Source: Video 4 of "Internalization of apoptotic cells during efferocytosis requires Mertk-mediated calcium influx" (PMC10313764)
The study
Efferocytosis is the uptake of apoptotic cells by phagocytes. The authors study what calcium inside the phagocyte does in this process, using mouse macrophages and beads coated with phosphatidylserine (PS), the lipid exposed on apoptotic cells, as stand-ins for apoptotic cells.

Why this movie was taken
To compare how macrophages handle PS beads with and without intracellular calcium chelation. The cells are live mouse bone marrow-derived macrophages. Left panel (Ctrl): untreated. Right panel (BAPTA-AM): pretreated with the intracellular calcium chelator BAPTA-AM (5 µM, 30 min, according to the methods). Green is CellMask, a plasma membrane stain; magenta is Cy3 on the PS beads, which are 6-8 µm across. Time-lapse confocal microscopy began right after beads were added, with an image every 20 s for 30 min; no clock is printed. Yellow asterisks mark beads the authors followed as being engulfed. Scale bar 20 µm.

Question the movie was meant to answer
How do the macrophage membrane and the marked beads interact over time in each condition, and does the time course differ between the two?

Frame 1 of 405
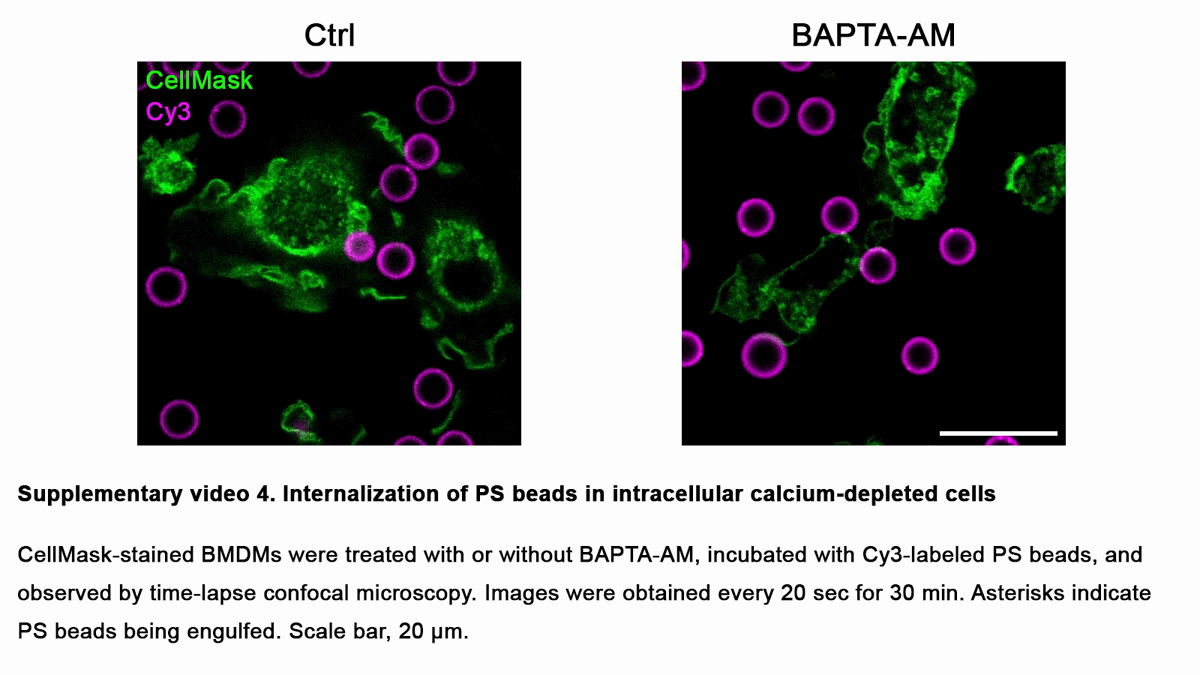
Macrophages clear apoptotic cells by recognising exposed PS, and here PS beads present that signal without the rest of a dying cell. In other work, PS receptors and bridging proteins tether the target and activate Rac, and the resulting actin assembly pushes membrane around it as a phagocytic cup. The cup then closes into a phagosome. BAPTA-AM buffers calcium inside the macrophage while leaving extracellular calcium largely available for PS binding, so the comparison can probe whether cytosolic calcium is needed for binding, cup extension, or closure and inward movement.

The control cells are at the contact stage. A large macrophage bears folded CellMask-positive ruffles, and one bead touches its edge beside a membrane fold. That bead looks filled rather than ringed, probably because the optical section grazes its Cy3-coated surface. Isolated membrane curves are probably ruffles crossing the focal plane. Near the bottom, a small membrane loop encloses faint Cy3, possibly an out-of-focus bead already being wrapped.

The thin, elongated chelated cell is already applying membrane to two beads: CellMask caps roughly a third of the rim of a large bead at its lower side and of a smaller one at its tapered tip, probably the first stage of cups. No bead is marked yet, and the cells already differ in shape and bead position, so one frame cannot reveal a calcium effect.

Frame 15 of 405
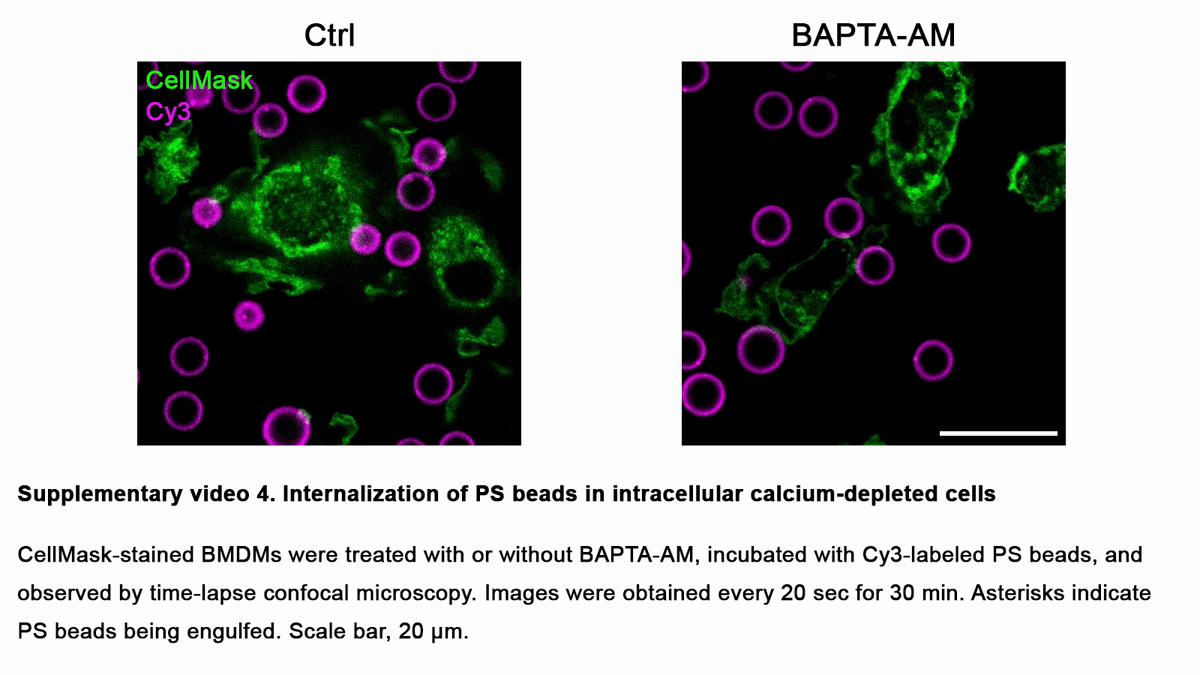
Over roughly the first minute, the control macrophages are sampling beads with mobile ruffles, and none has visibly formed a closed cup. Folds beneath the large cell spread and collapse between successive images, a speed that fits actin-driven ruffling. More beads arrive, probably by settling. One meets a small membrane loop left of that cell, with CellMask overlapping Cy3 at the contact. The bead on the cell's opposite edge remains attached without being drawn in.

Wrapping of the bead near the bottom is less advanced than I first thought: it went from a faint patch to a disc to a wide ring, as expected if it sank through the focal plane, and CellMask persists only on part of its rim.

The thin chelated cell keeps both membrane caps, and the one on its large bead creeps from about 30% to nearly 40% of the rim, hugging the bead surface. Calcium buffering has therefore not prevented close membrane apposition or slow spreading. Faint Cy3 at that cell's left lobe is probably another bead outside the focal plane. Neither condition has a marked bead, so engulfment timing cannot yet be compared.

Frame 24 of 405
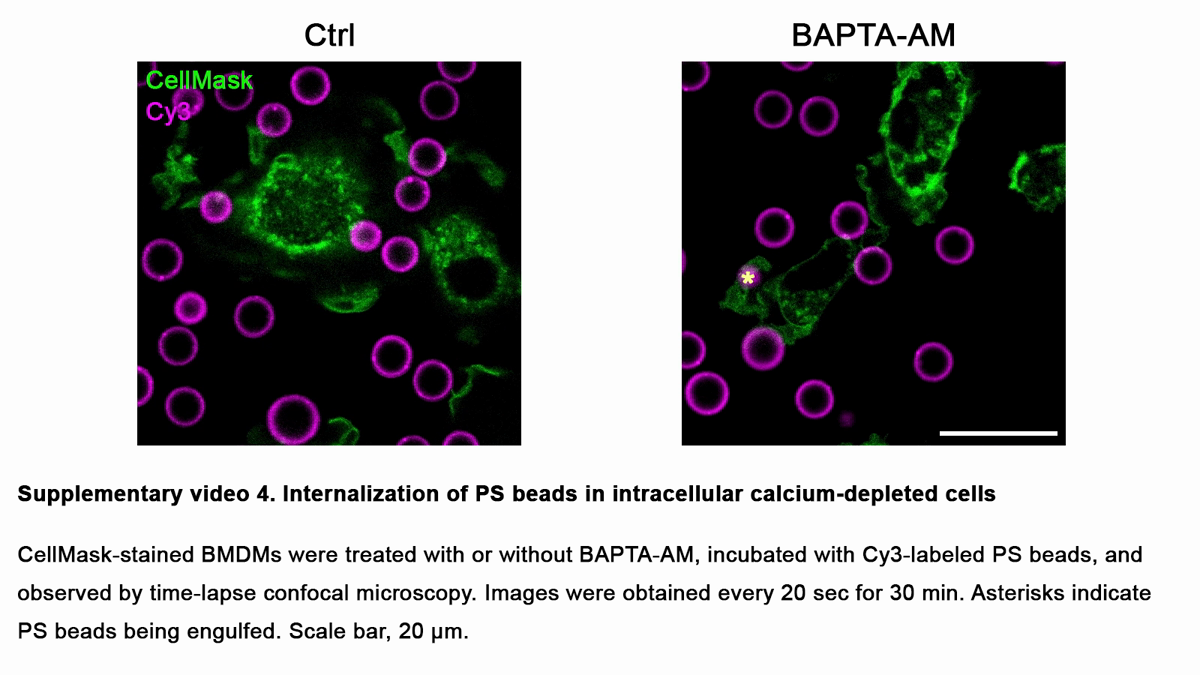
A chelated macrophage now has the first bead the authors mark as being engulfed, so BAPTA-AM has not prevented uptake from starting. The faint Cy3 I noted in the thin cell's left lobe sharpened over about 40 s into a small disc within CellMask-positive folds, confirming a bead entering the focal plane. It may be settling onto the lobe or being drawn in, and no closed membrane ring is resolved around it. The same cell's unmarked large bead is further along: its membrane cap has spread over nearly half the visible rim, as expected of a cup zippering along a PS-coated surface.

In control, the ruffles beneath the large cell collapsed while a curved fold rose farther along its lower margin. It holds no Cy3, so it is probably a ruffle or macropinocytic cup. The left bead moved about 1.5 µm toward the cell as its membrane loop shrank; tethering could do this, but unattached beads drift similarly. The opposite-edge bead remains bound without visible wrapping. The earlier mark under chelation may reflect when beads arrived, so it does not mean faster uptake.

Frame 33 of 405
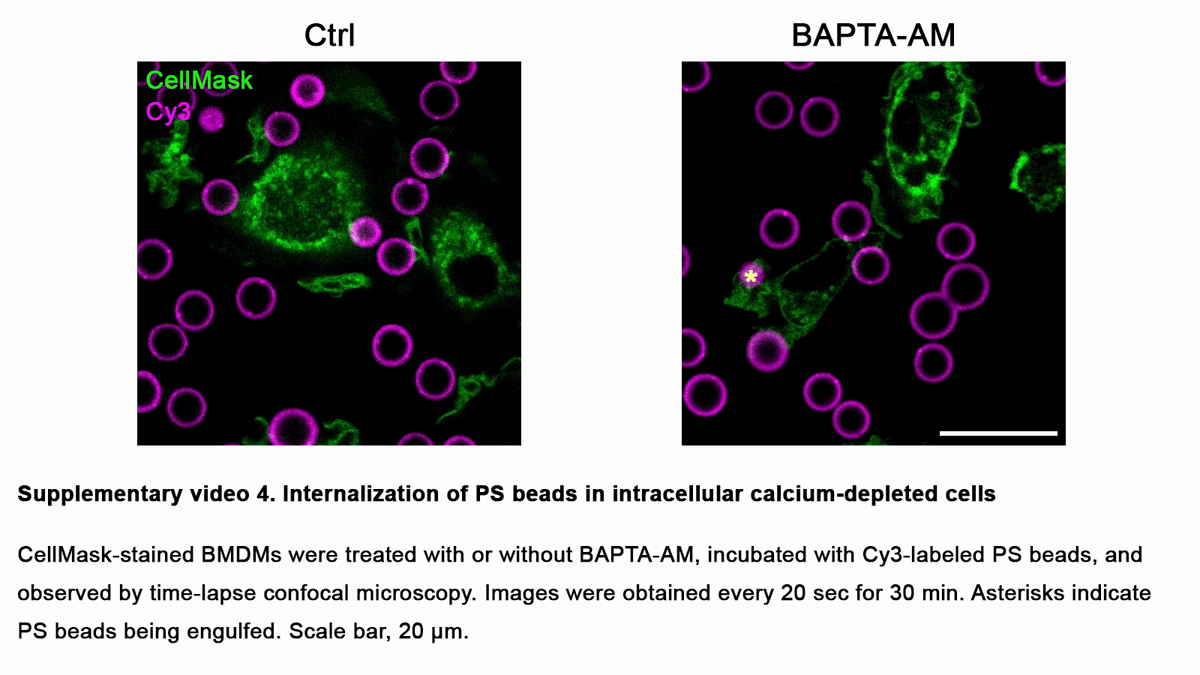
The control macrophages are now bringing ruffles against beads, but none has enclosed one. Within about 40 s, a thin hooked fold, probably from the right-hand cell, rises beside the bead between the two large cells and broadens into a narrow loop along that bead's side. This could be the first edge of a phagocytic cup or a passing ruffle; persistence and spreading around the bead would favour a cup. The fold beneath the large cell narrows to a flattened, bead-free loop, supporting ruffling independent of uptake. The left bead changes from a filled disc to a ring and slides along the cell margin, so settling and drift now look likelier than the tethered pull I considered.

The chelated macrophage keeps its marked bead within the folded lobe, shifting only about half a micrometre, which fits stable attachment. On its large unmarked bead, the cup edge passes halfway around the rim as the bead moves about 0.6 µm toward the cell. Tight cup extension is thus under way with calcium buffered, while the control cells are still mainly ruffling beside their beads.

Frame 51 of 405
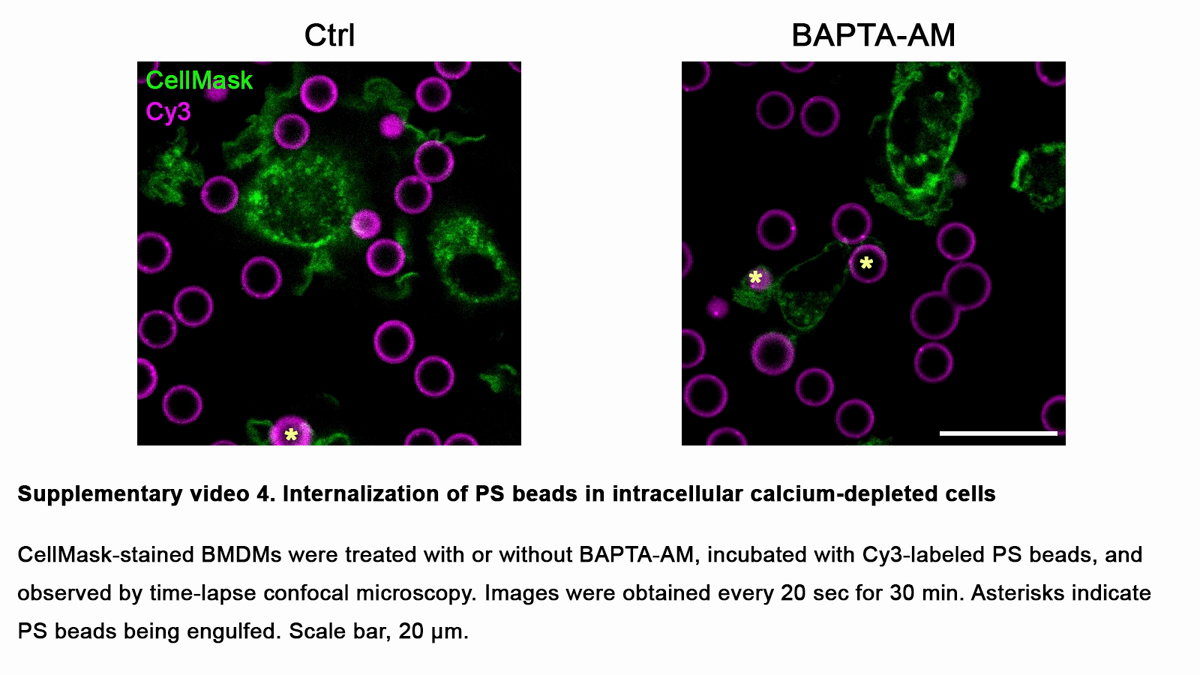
Both conditions now have beads the authors count as being engulfed: one in control and a second under BAPTA-AM. The control bead is the one at the bottom of the field, where CellMask-positive loops persist on both sides for over a minute, probably the arms of a phagocytic cup cut in cross-section. Its ring also fills in as the optical section nears one pole, so the bead is shifting vertically; it could be pulled downward, but one plane cannot give the direction.

The hooked fold between the two large control cells shrinks to fragments without spreading around its bead, which favours a passing ruffle.

In chelated cells, the first bead shifts about 1.5 µm toward the thin cell's body as the lobe around it narrows, so tethering or pulling is plausible. The newly marked bead, at that cell's tapered tip, has faint CellMask along about 40% of its rim, and the large unmarked bead is coated over more than half, so both cups remain partial. This membrane is dim because the thin cell itself is dim. The larger neighbour still spreads ruffles, so 5 µM BAPTA-AM spares membrane motility as well as cup growth. Completion remains untested.

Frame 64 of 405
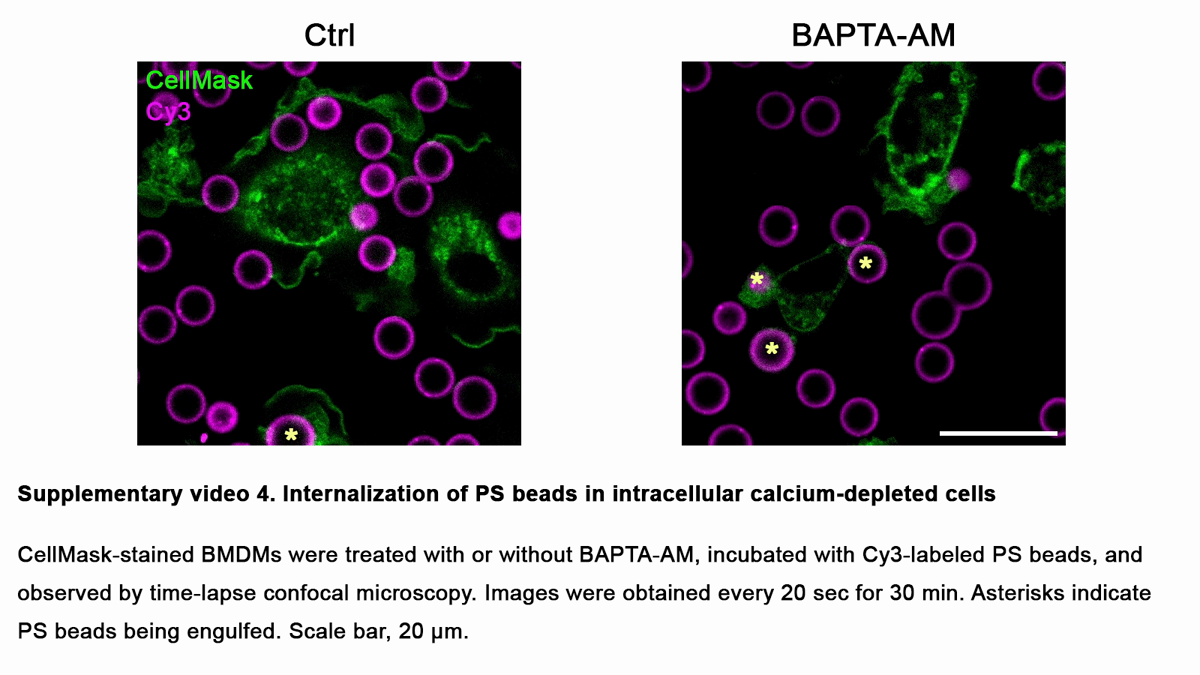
The control macrophage holding the marked bead is building more membrane around it. Over about a minute, a short curved fragment grows into a broad arc above the bead while CellMask thickens along its flank. The arc stands a few micrometres off the bead, so it looks more like a spreading ruffle than a tight, receptor-zippered cup; PS can induce such macropinocytosis-like ruffling in other work. The bead's filled profile opens into a thick ring, so it is still shifting vertically, and no closure is visible.

Elsewhere in control, a fold from the large cell reaches the left bead's edge, and a broader CellMask patch appears beside the bead between the cells. This suggests repeated probing rather than the single passing ruffle I favoured.

Under BAPTA-AM, the thin cell's large bead gains its mark just as CellMask comes to follow almost its whole rim, and the tip bead's cup passes halfway. Both coats lie tight against the bead, a zippered form unlike the loose control arc. The beads themselves move no more than about half a micrometre. Calcium buffering has therefore not stopped cup extension across the visible section, although one plane cannot show whether the cup has sealed.

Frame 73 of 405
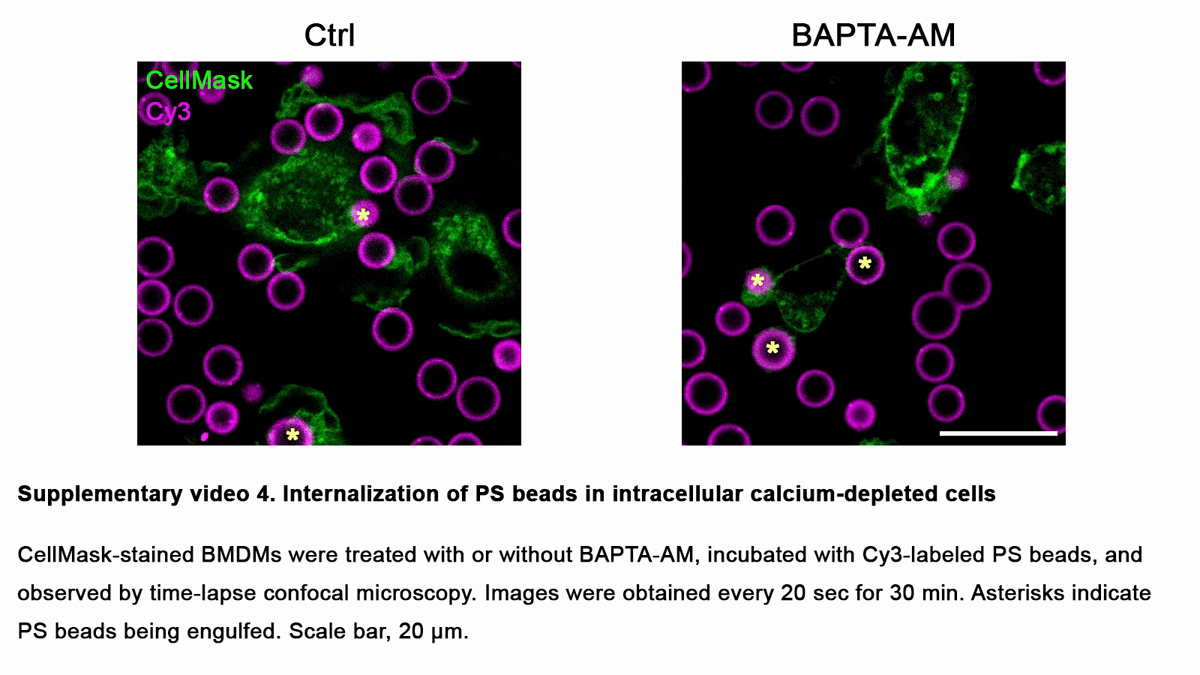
The large control macrophage now has its first bead marked as being engulfed: the one bound to its edge since the start. About five minutes of attachment before marking suggests that PS binding is quick and commitment to uptake slower. The bead barely moves, and CellMask overlaps mainly its cell-facing side, so this probably represents early cup formation. Its persistent filled profile places it near one pole in this section, and wrapping above or below could be missed.

The lower control macrophage keeps its arc over the first marked bead for another 40 s, while folds multiply along one flank. That persistence supports a sustained response to the bead, although the arc remains loose. Between the two large cells, the CellMask patch extends a bead-free loop, consistent with continued ruffling.

Under BAPTA-AM, the thin cell's large bead now carries CellMask around its entire visible rim, and the coat on the tip bead extends over about four-fifths of its rim. The beads stay almost still while this happens, so membrane is advancing over them rather than the beads sinking sideways into the cell. Chelation has therefore spared cup extension at both sites.

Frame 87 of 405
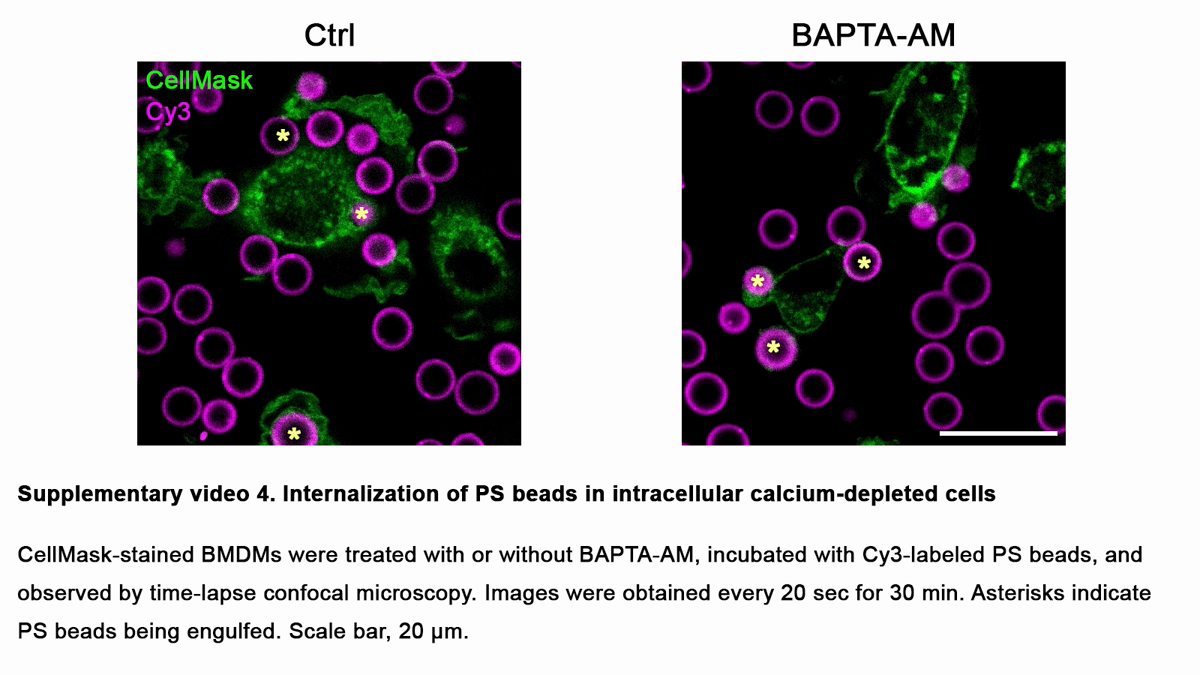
The control macrophages are moving from probing to wrapping. In the lower cell, the loose arc over the marked bead comes down on both flanks within about a minute, and CellMask now also follows the bead's visible rim. This strengthens the cup interpretation over chance ruffling, although the field edge hides the far side. The large cell's edge-bound bead gains CellMask on its outward side while staying in place, so membrane now surrounds its profile, probably by actin-driven cup extension. That cell also has a newly marked bead between its body and upper ruffle; the ruffle touches the bead but does not surround it.

Under BAPTA-AM, the tip bead's coat closes into a thin CellMask ring in this section, joining the ring already around the large bead. The thin cell has thus wrapped two beads across the visible plane by about 6 min, no later than control. The larger chelated cell keeps remodelling its edge as another bead comes into focus at its tip, probably by settling. Chelation leaves contact, motility and cup extension intact here; whether the cups seal above or below the plane is unknown.

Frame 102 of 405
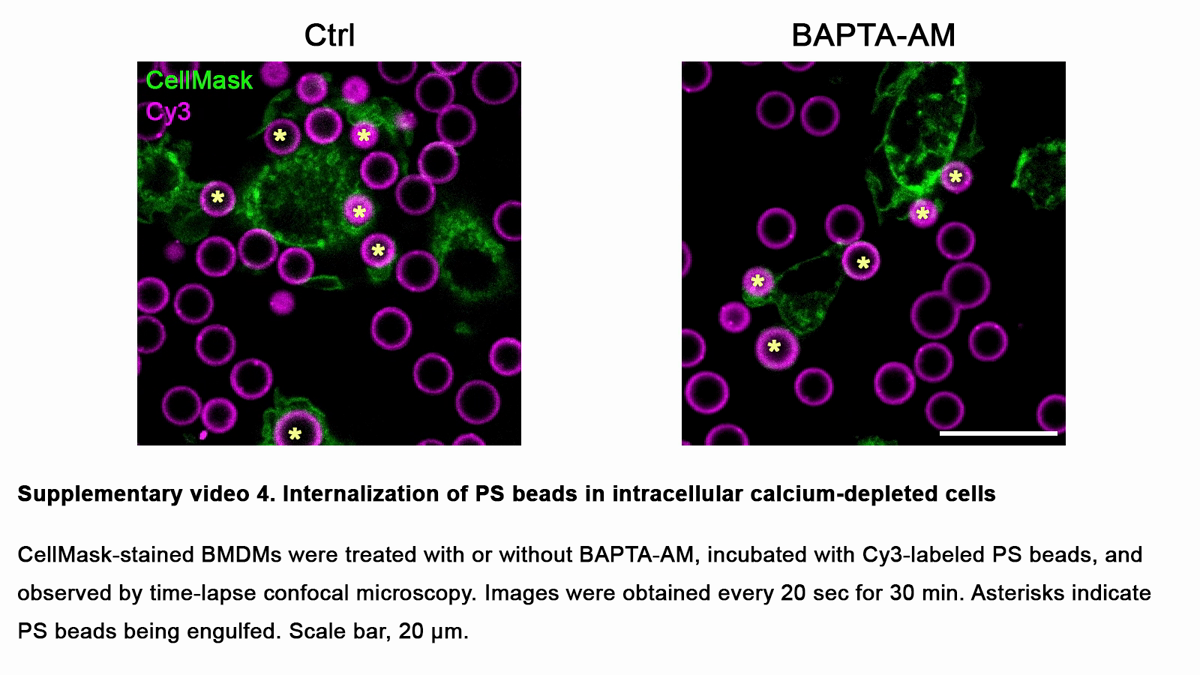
The macrophages are committing to more beads in both conditions, so chelation still permits the engagement that earns a mark. Over about a minute, control gains three marked beads (six in all) and BAPTA-AM gains two (five). Both new chelated beads sit at the larger cell's folded tip, so the marked beads no longer depend on one thin cell. Bright membrane folds there already cover most of each new bead's profile, and the thin cell's two side beads keep their complete CellMask rims.

In control, the lower cell's folds draw closer to its bead, consistent with a cup tightening. The bead between the two large cells is now marked as CellMask shifts from its flank to beneath it and spreads over more than half its rim, so the ruffles I considered passing may have been productive probing. The edge-bound bead's profile widens with little lateral motion, suggesting vertical movement, perhaps into the cell. A neighbouring macrophage spreads membrane to another newly marked bead, so two phagocytes may be contacting it.

Wrapping thus looks similar in the two conditions so far. Any calcium-dependent difference would have to lie in sealing above or below this plane, or in moving the bead inward.

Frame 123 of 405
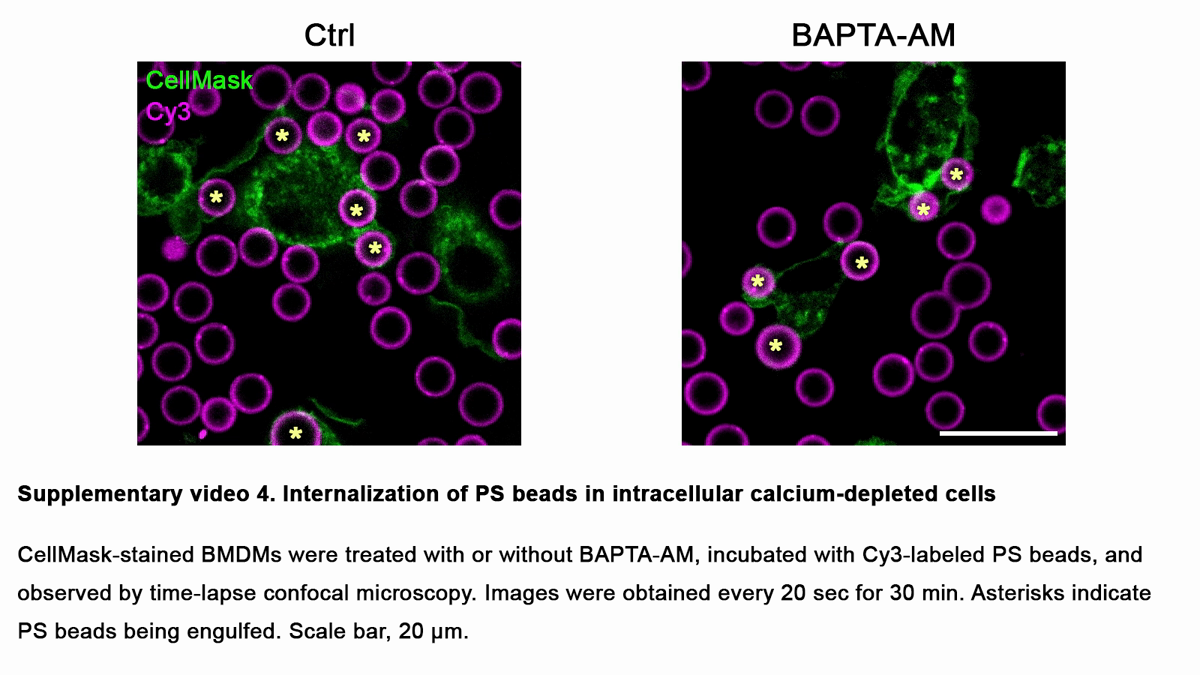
The control macrophages are completing cups around several beads, as seen in this plane. The bead between the two large cells, half wrapped about 1.5 minutes ago, is now bordered by CellMask around its whole rim and moves about 0.6 µm toward the large one, which fits a cup that has closed in section and begun a gentle pull. The edge-bound bead opens from a filled profile into a ring, still fully edged by CellMask, so mostly vertical movement has brought its middle into focus. An unattached bead nearby opens the same way, however, so settling remains possible.

The lower cell's loose folds largely disappear, but CellMask stays bright along the bead's visible rim, so the ruffles have probably collapsed onto the bead or been retracted after wrapping it. Long thin folds also extend from other control cells, so exploration continues.

Under BAPTA-AM, the larger cell's folds now cover nearly the whole profile of both its beads, and the lower one shifts about 1.2 µm toward the cell, while the thin cell's wrapped beads barely move. Chelation therefore blocks neither wrapping nor short inward movement. Neither condition gains or loses a mark.

